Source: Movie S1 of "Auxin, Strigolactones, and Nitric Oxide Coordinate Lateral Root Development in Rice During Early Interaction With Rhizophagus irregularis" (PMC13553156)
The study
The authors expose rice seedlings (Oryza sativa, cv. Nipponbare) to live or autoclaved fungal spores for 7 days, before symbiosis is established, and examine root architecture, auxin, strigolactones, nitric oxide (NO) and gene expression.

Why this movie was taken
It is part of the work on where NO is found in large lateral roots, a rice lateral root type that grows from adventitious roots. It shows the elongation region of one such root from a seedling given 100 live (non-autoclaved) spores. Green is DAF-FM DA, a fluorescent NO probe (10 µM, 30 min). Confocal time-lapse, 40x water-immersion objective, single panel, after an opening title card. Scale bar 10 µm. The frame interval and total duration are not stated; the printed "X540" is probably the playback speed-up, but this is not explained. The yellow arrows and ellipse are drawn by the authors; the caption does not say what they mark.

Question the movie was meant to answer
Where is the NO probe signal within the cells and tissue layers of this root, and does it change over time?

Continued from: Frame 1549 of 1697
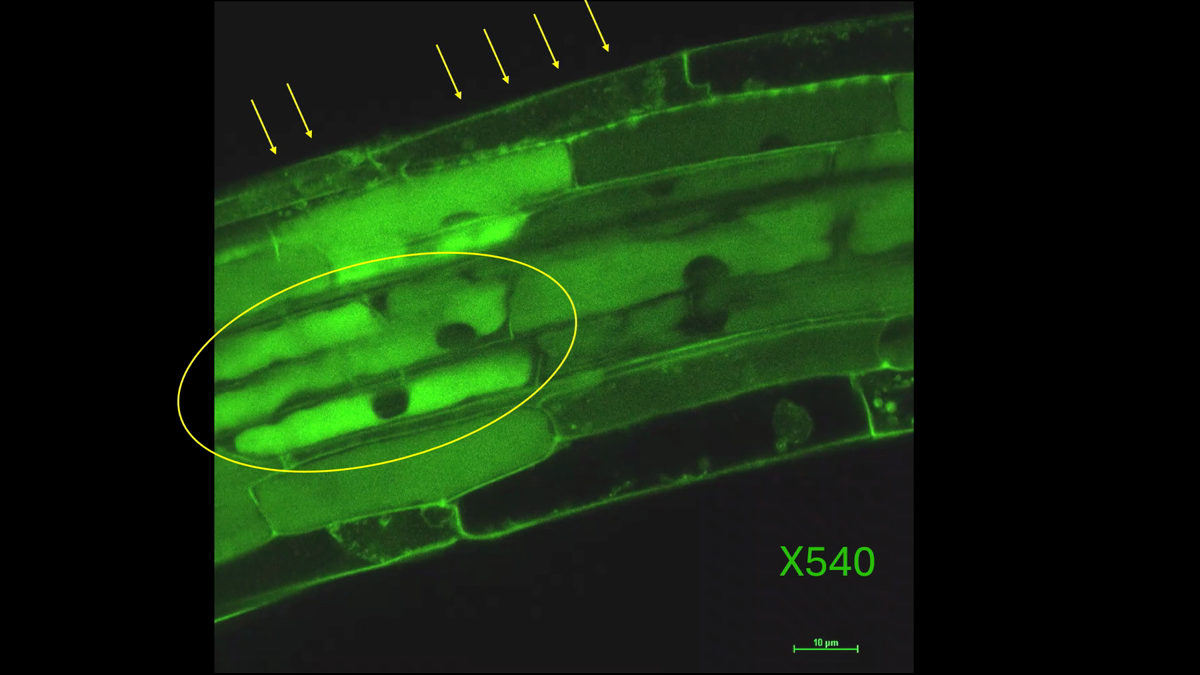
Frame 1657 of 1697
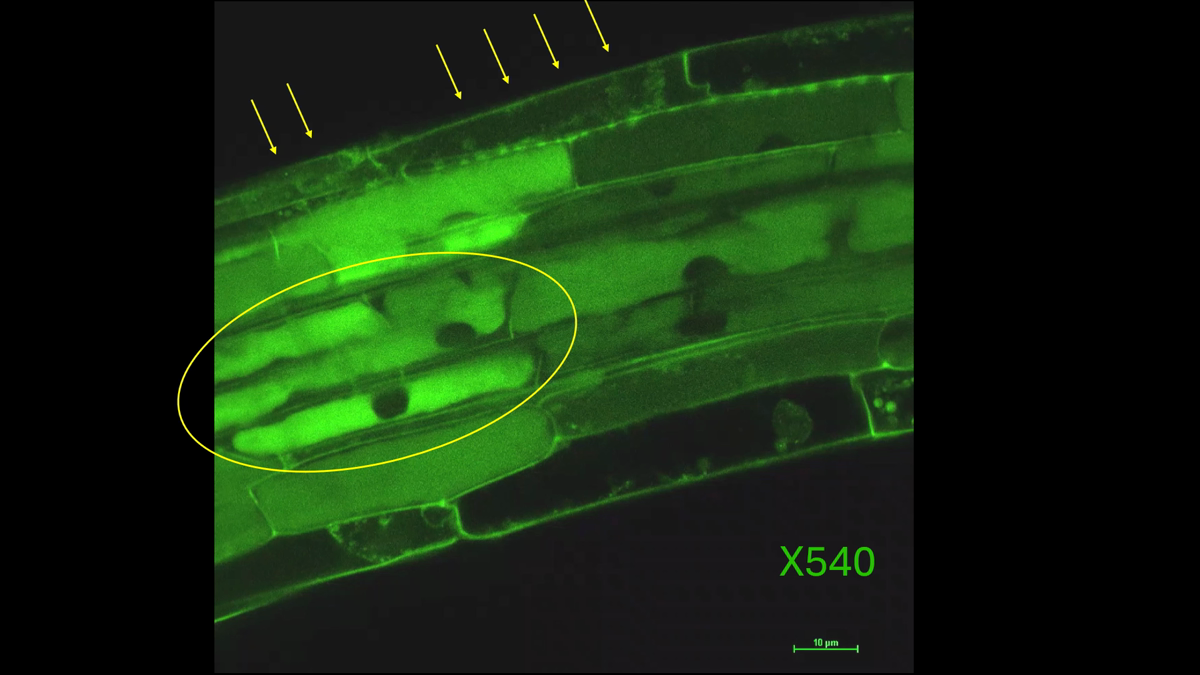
The inner cells refold their tonoplasts once more, and each vacuole keeps its own probe level. Beside the brightest cell, the brighter block near the end wall gradually regains a sharp, indented inner boundary, and the dark notch above it becomes more distinct. Cytoplasm pressing between vacuolar lobes would explain both. The edge's return makes my last argument against a separate compartment less decisive, because such a compartment could also blur and sharpen as it crosses the optical plane. The brightest cell holds both lobes around its probable nucleus, with only slight margin changes.

Beneath the arrows, the probable epidermal cell's granular cluster becomes more clearly divided into two bands, and a small body appears beyond the neighbouring end wall. Carried organelles probably account for both.

Nuclei and walls hold position and no neighbour gains signal. The retained vacuolar signal inside and the mobile peripheral specks outside thus persist late in the movie, without a detectable NO wave.

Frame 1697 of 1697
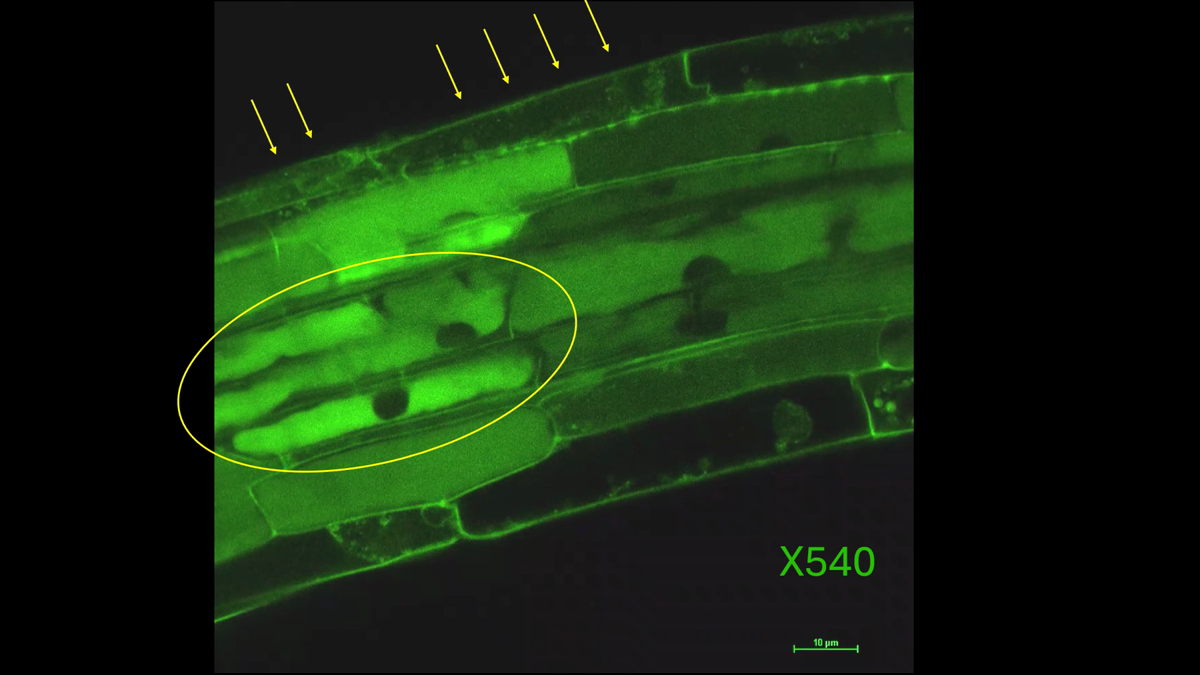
The inner cells end the movie still refolding their tonoplasts around retained probe. In the brightest cell, the vacuolar lobes become wavier along their margins around the unmoved probable nucleus, and nearly all vacuoles dim by about 5% together, more likely an imaging shift than NO loss. Alongside it, the brighter block near the end wall loses contrast along its inner boundary again, as a shifting tonoplast fold or overlapping cytoplasm would allow. Several margins change together, so slight focus drift may contribute. Beneath the arrows, one of the two granular bands in the probable epidermal cell becomes less distinct, probably as organelles disperse or leave the plane.

Over the whole movie, probe signal stays mainly vacuolar in the inner files and peripheral and speckled in the probable epidermis. Beneath that stable pattern, vacuoles drift apart slowly: the brightest cell loses roughly a tenth, while the narrow compartment nearer the surface and a vacuole in the neighbouring file each gain about a fifth. A tilting focal plane could produce this, so could some new NO product or moving dye, and no travelling front is seen. One nucleus beside the brightest cell has also crept about 1 µm towards its end wall, although walls have not moved. Whether spores or NO itself set the differences between cells would need untreated and autoclaved-spore roots, and an NO scavenger control.

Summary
The elongating rice root cells hold the NO probe in different compartments according to tissue layer. In the inner files, the signal fills large vacuoles around dark probable nuclei; in the probable epidermis, vacuoles are dark and signal lies in the periphery, specks and a speckled probable nucleus. This pattern is present when imaging begins (frame 153) and persists to frame 1697.

Within it, cytoplasm and tonoplasts keep moving. Vacuole margins become scalloped, smooth by frame 529 and fold again repeatedly. In the file beside the brightest cell, a probable nucleus creeps about 1 µm towards its end wall, mostly between frames 337 and 1097, while cytoplasm gathers in the corner ahead of it and a dark pocket behind it shrinks from about 28 to 7 µm². The far end of the brightest cell's lobe changes little until about frame 1060, then dims by roughly a tenth against its base and largely recovers by frame 1473, most likely as its margin shifts through the optical plane. Further along, a dark gap between two vacuoles widens from about 2.6 to 4.3 µm. Walls move less than about 0.1 µm, so no elongation is detected. The movie holds about 102 distinct images, each shown for about 15 frames; the real interval is not stated.

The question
The movie answers location fairly clearly and change only partly. Frames 153, 589 and 1697 show mainly vacuolar signal in inner cells, with sharp differences between neighbours, and peripheral, speckled signal in the probable epidermis. Layer identities come from position, since no wall or layer marker is present. The companion z-stack, apparently of the same root, shows the same contrast at several depths, although a few cells at the surface there do fill their vacuoles.

Over time, individual vacuoles do drift: from early to late images the brightest cell loses about 6-10%, vacuoles further along lose a similar amount, and the narrow compartment nearer the surface and one vacuole beside the brightest cell gain just over 20%. These opposite trends cannot be bleaching alone. A slow tilt or focus drift could explain them, as could new NO product or dye movement. The brightest signal is also partly clipped in the video. Shared dips and rises of 5-10% between single images are imaging shifts. No signal visibly sweeps between cells or layers. DAF-FM retains its product, so stable brightness cannot exclude slow or falling NO production, and vacuolar signal need not mean NO is made there. DAF dyes can also respond to ascorbate and dehydroascorbate [PMC6022593]. One treated root cannot show that spores caused the pattern.

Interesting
Adjacent inner cells hold very different vacuolar signal, with abrupt steps at end walls. This could reflect individual NO history, dye loading, vacuolar pH or phenolics; in other plant cells, anion transporters pump esterase-trapped fluorescein dyes into vacuoles, where anthocyanin can quench them [PMC6963288]. The difference is certain; its cause is not. An NO scavenger, unstained roots, a pH dye and a genetically encoded NO sensor would help separate these.

The probable epidermis excludes signal from its vacuoles here, while inner vacuoles fill. Layers may differ in moving trapped dye across the tonoplast, or in vacuolar chemistry. I am fairly confident of the contrast, less so of the cause. Tonoplast and layer markers, with transport inhibitors, could test it.

Vacuoles fold and one nucleus creeps without visible elongation. In rice lateral-root epidermis, tonoplast invaginations are known to move as strands and bubbles that change into each other [PMC7352260], which fits the folding seen here in inner cells. If X540 is playback speed-up, each playback second spans nine minutes and, at 30 frames per second, images would be about 4.5 minutes apart; streaming would then be too fast to follow and remains a guess, and growth may have finished or been slowed by mounting or light. Timed z-stacks with tonoplast and actin markers, actin inhibitors and root-growth measurements before and after imaging would distinguish remodelling, focus drift and growth arrest.

